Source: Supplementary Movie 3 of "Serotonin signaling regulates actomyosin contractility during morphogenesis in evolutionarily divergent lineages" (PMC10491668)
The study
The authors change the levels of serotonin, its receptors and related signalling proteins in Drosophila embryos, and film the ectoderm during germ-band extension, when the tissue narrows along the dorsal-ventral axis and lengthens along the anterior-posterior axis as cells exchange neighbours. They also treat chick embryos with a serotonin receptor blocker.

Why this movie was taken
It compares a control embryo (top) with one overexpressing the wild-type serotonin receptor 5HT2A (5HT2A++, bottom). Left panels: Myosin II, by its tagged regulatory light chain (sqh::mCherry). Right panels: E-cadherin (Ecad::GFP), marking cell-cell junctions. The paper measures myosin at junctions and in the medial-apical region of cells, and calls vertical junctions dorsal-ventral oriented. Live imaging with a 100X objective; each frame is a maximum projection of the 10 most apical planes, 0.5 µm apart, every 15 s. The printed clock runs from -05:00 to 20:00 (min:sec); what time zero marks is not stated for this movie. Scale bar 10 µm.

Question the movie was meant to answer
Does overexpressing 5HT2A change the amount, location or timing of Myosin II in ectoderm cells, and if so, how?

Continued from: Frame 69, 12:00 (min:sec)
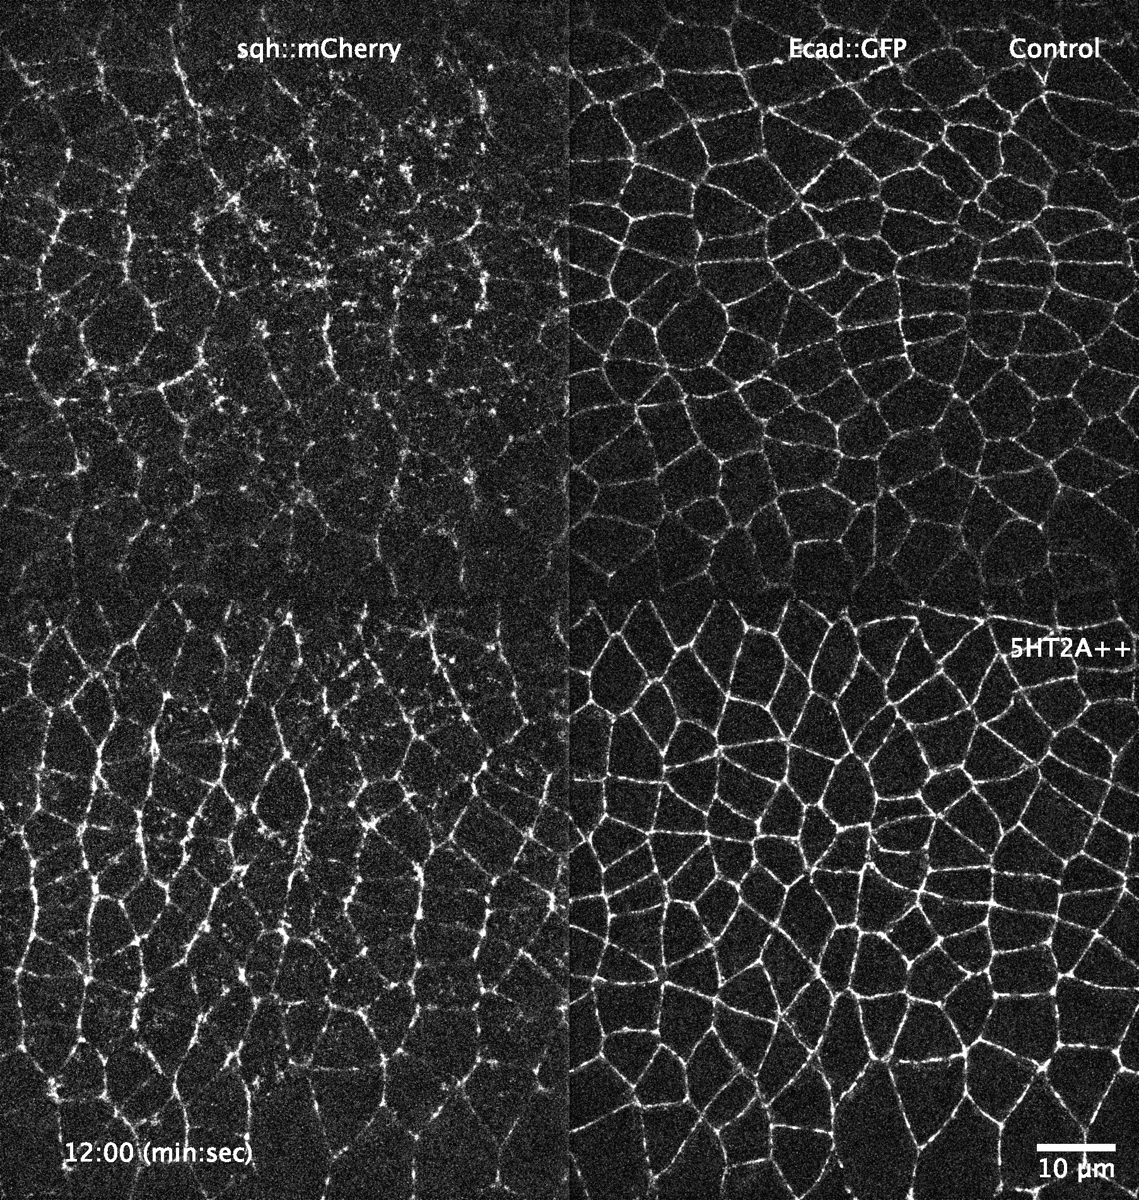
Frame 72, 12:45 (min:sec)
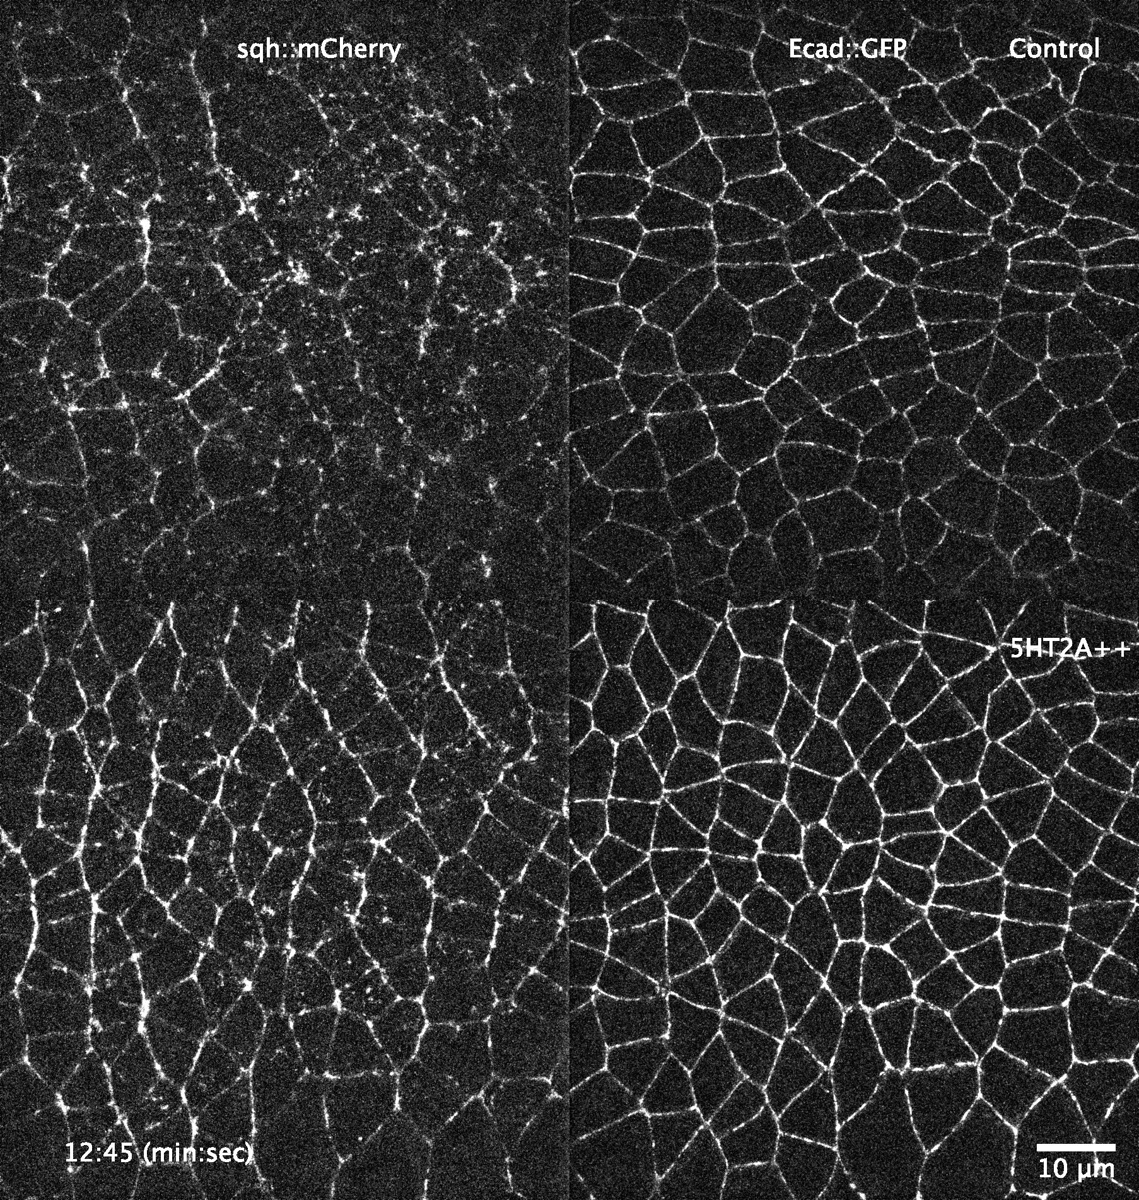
The control ectoderm stays in its medial-apical phase, now about a minute long, while the 5HT2A++ sheet keeps its myosin mainly on junctions. Control sqh::mCherry clusters still cover the dorsal apices. The short vertical junction that loaded strongly by 12:00 has faded despite those neighbouring clusters, so any medial supply did not sustain it. Another short vertical junction, farther along the sheet, brightened instead.

Some control E-cadherin contacts among the cluster-bearing cells are crinkled, suggesting slack membrane as the apices contract beside weakly loaded junctions. Most 5HT2A++ contacts are straighter, as expected from higher junctional tension, which is not measured here.

In 5HT2A++, medial puncta appeared in central compact cells around 12:15, then shrank to small groups, while cables persisted and a dorsal line strengthened obliquely. The extra receptor therefore still seems to favour junctional recruitment, with staging and focus as caveats. Among the narrow cells, a transverse contact that opened before 12:00 widened to about 2 to 3 µm, separating the two cells that used to touch and completing their neighbour exchange.

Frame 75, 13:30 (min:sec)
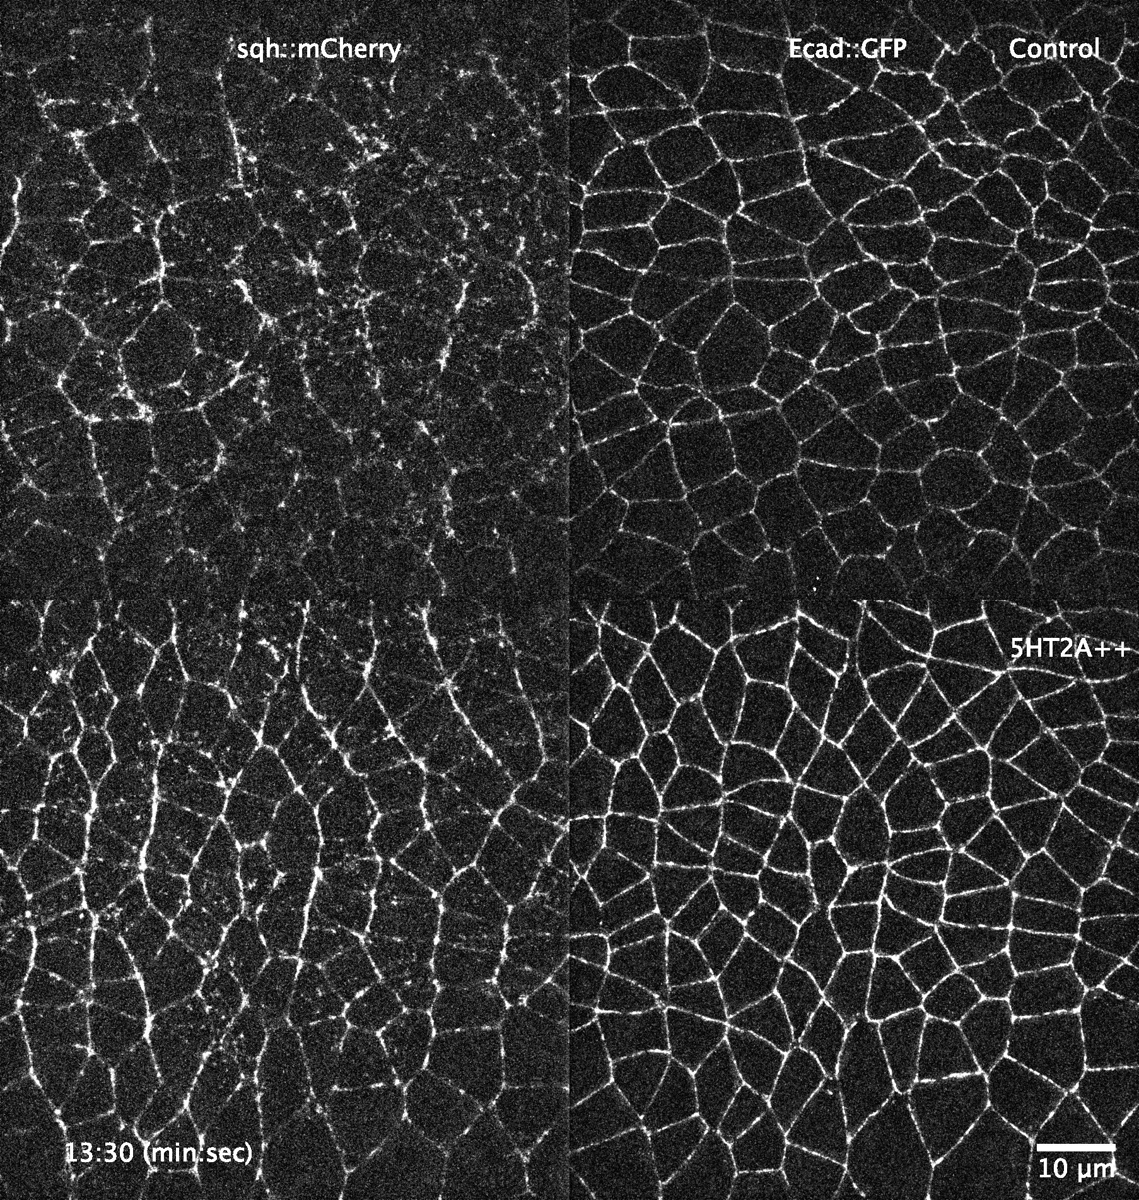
The control ectoderm is leaving its medial-apical phase and putting Myosin II back on vertical junctions. Its dense sqh::mCherry clusters thinned after 13:00, while short vertical lines became clearer among the same dorsal cells. Medial material may be joining junctions, but no cluster can be traced into one. Scattered puncta remain, and one transverse contact still carries myosin.

The 5HT2A++ ectoderm also went through medial assembly, with puncta prominent in dorsal and then central compact apices around 13:00 to 13:15 before partly dispersing. Its cables persisted meanwhile, and those toward the dorsal end are now more continuous, while some others thinned. Both tissues therefore alternate between pools, but 5HT2A++ keeps more junctional myosin throughout, with focus still a caveat.

Each sheet opened another transverse contact from a four-way vertex around 13:00 to 13:30, so exchanges continue on both junctional backgrounds. The control's axial displacement slowed to about 2.6 µm but is still well above that of 5HT2A++, which moved less than 1 µm along the anterior-posterior axis and about 2 µm ventrally.

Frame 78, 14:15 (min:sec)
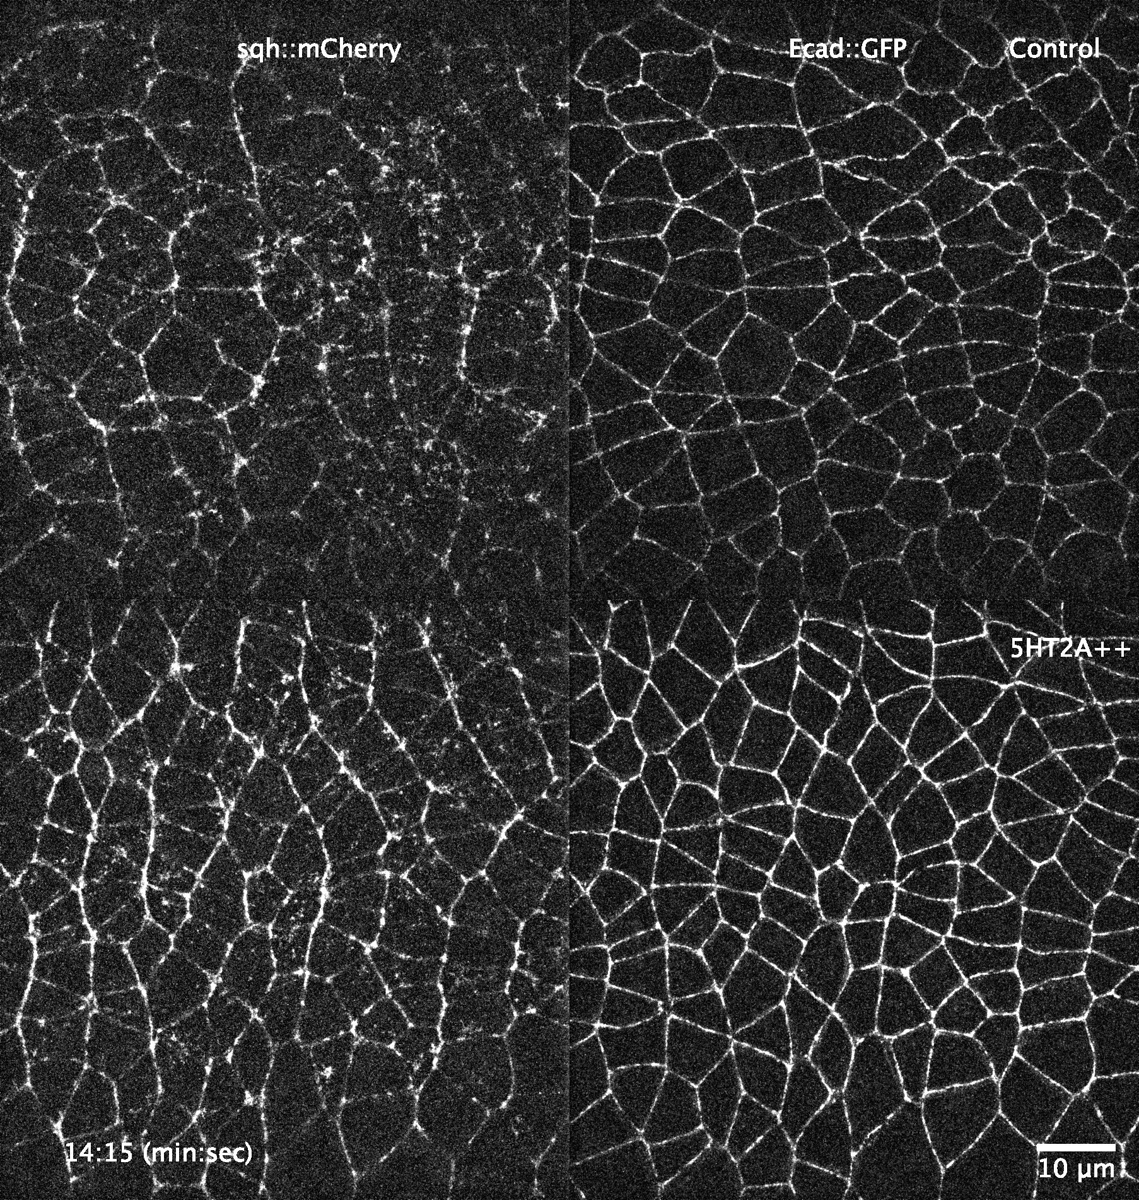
The control ectoderm has not settled into a junctional state: it re-enters medial-apical assembly alongside partial junctional recovery. From 13:45, sqh::mCherry puncta gathered again over central and dorsal apices and are still scattered there at 14:15, so the 13:30 reading that the tissue was leaving its medial phase was premature. One vertical junction beside these cells strengthened meanwhile, while elsewhere myosin outlines cells at several orientations, suggesting weaker local polarity or junctions turning as cells rearrange.

The 5HT2A++ ectoderm shows a similar medial round, with small clusters mostly in dorsal and some compact central apices around 13:45 to 14:15. Its multicellular vertical cables persist and remain brighter than control junctions. Simultaneous medial pulses without loss of the cables support a receptor effect mainly on junctional myosin level or retention, with focus and staging still unresolved.

Two more 5HT2A++ quartets opened transverse contacts around 14:00 after their vertical junctions had collapsed, so the heavily loaded network is shrinking some junctions to completion while other cables stay long.

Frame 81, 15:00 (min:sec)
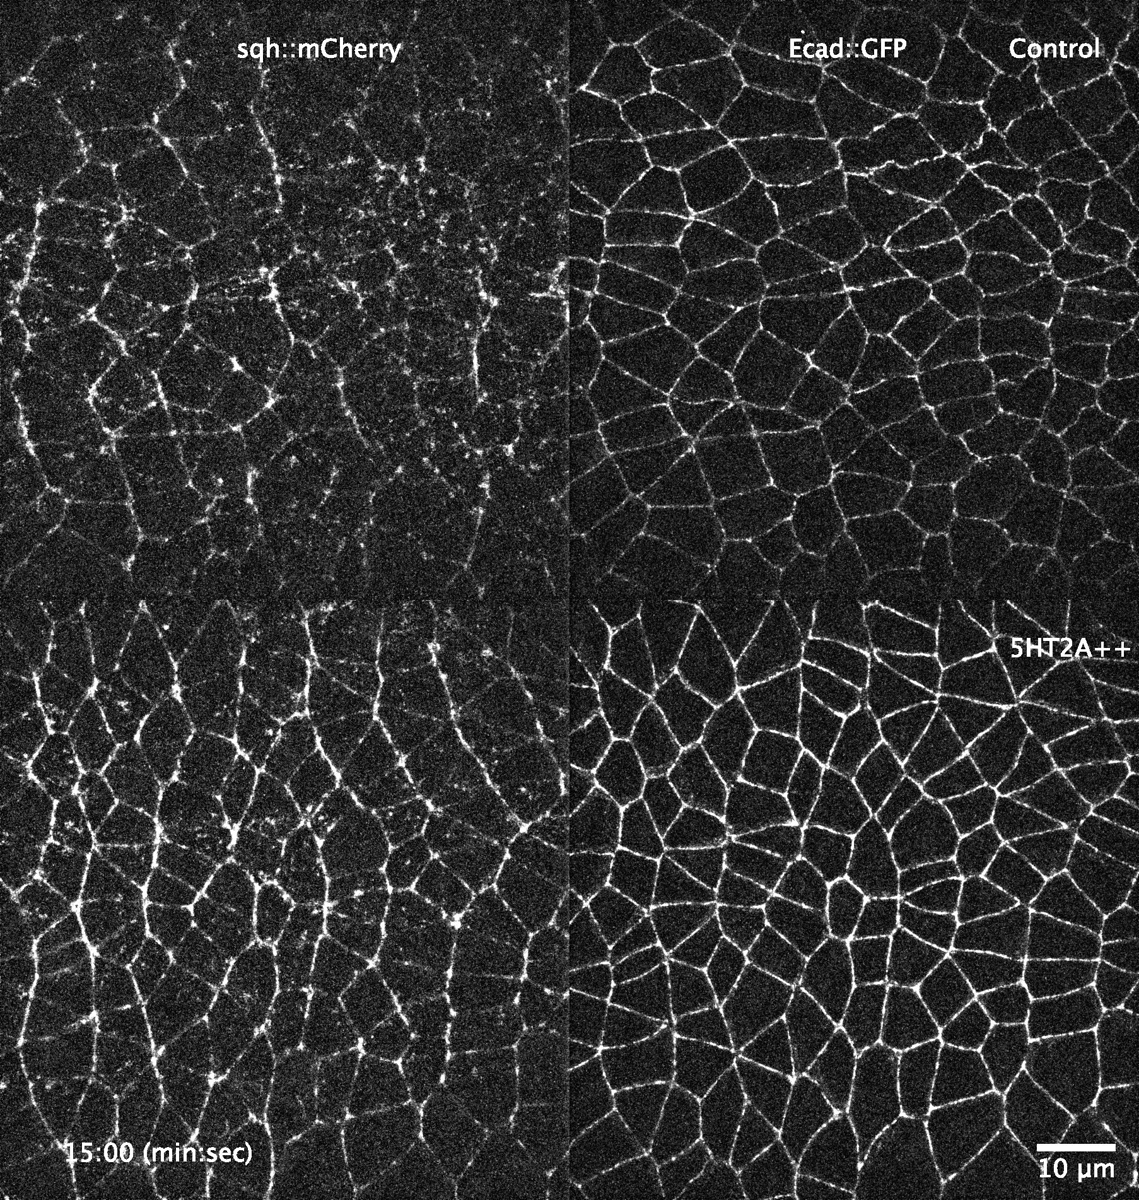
The two ectoderms still cycle medial-apical Myosin II, but on different junctional backgrounds. In the control, sqh::mCherry puncta peaked over the dorsal apices near 14:30 and then spread more thinly, reaching cells farther along the sheet by 15:00. One vertical line beside them brightened and stayed strong, while much of the surrounding junctional network remains faint and beaded. Local recruitment therefore continues during a medial round.

The 5HT2A++ cables held across several cells while medial clusters shifted toward central compact apices. One small cell there is now outlined by myosin on nearly every side and has dense E-cadherin contacts. Its apex narrowed slightly, which suggests that polarity can give way locally to a more uniform contraction, though its contacts may simply be reorienting. Its own neighbours stayed the same, while the transverse contacts that opened elsewhere in the sheet since 13:00 lengthened.

The control again moved farther along the anterior-posterior axis, about 2 µm against less than 1 µm; 5HT2A++ moved mainly ventrally. This still gives no link between extra junctional myosin and faster tissue flow.

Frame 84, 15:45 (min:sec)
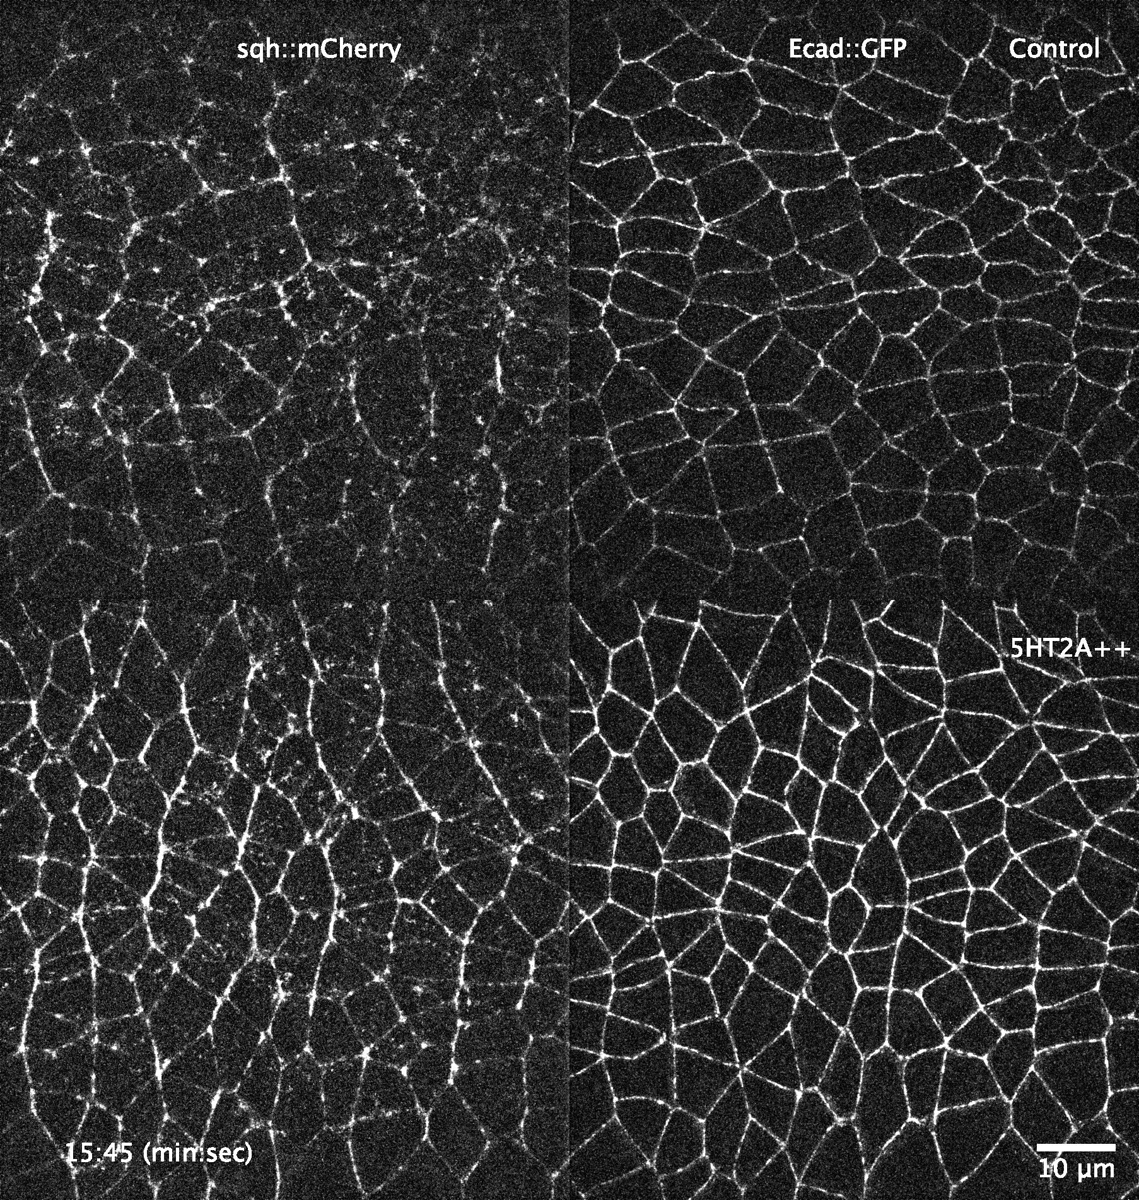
The 5HT2A++ ectoderm is consolidating Myosin II into vertical cables. Through the compact central cells, sqh::mCherry segments that were offset and broken at 15:00 joined by 15:30 to 15:45 into a line several cells long, and the neighbouring cable brightened too. The small cell outlined on nearly every side now keeps its strongest myosin on the vertical side shared with this cable, while its other contacts faded and its E-cadherin outline lengthened dorsoventrally. The uniform contraction suggested at 15:00 was therefore brief or only apparent. Polarised recruitment, or the pull of a shared cable, explains its shape better. Medial puncta persist in patches among nearby apices without displacing the cables.

In the control, medial puncta thinned after a dense phase around 15:15, and one vertical line became more continuous, but oblique and transverse contacts also carry myosin. Junctional recovery is thus partial and less aligned than in 5HT2A++. The control still moves farther along the anterior-posterior axis, a little under 2 µm against about 0.5 µm. Another 5HT2A++ four-way vertex opened into a transverse contact meanwhile, so exchange continues beneath the lasting cables.

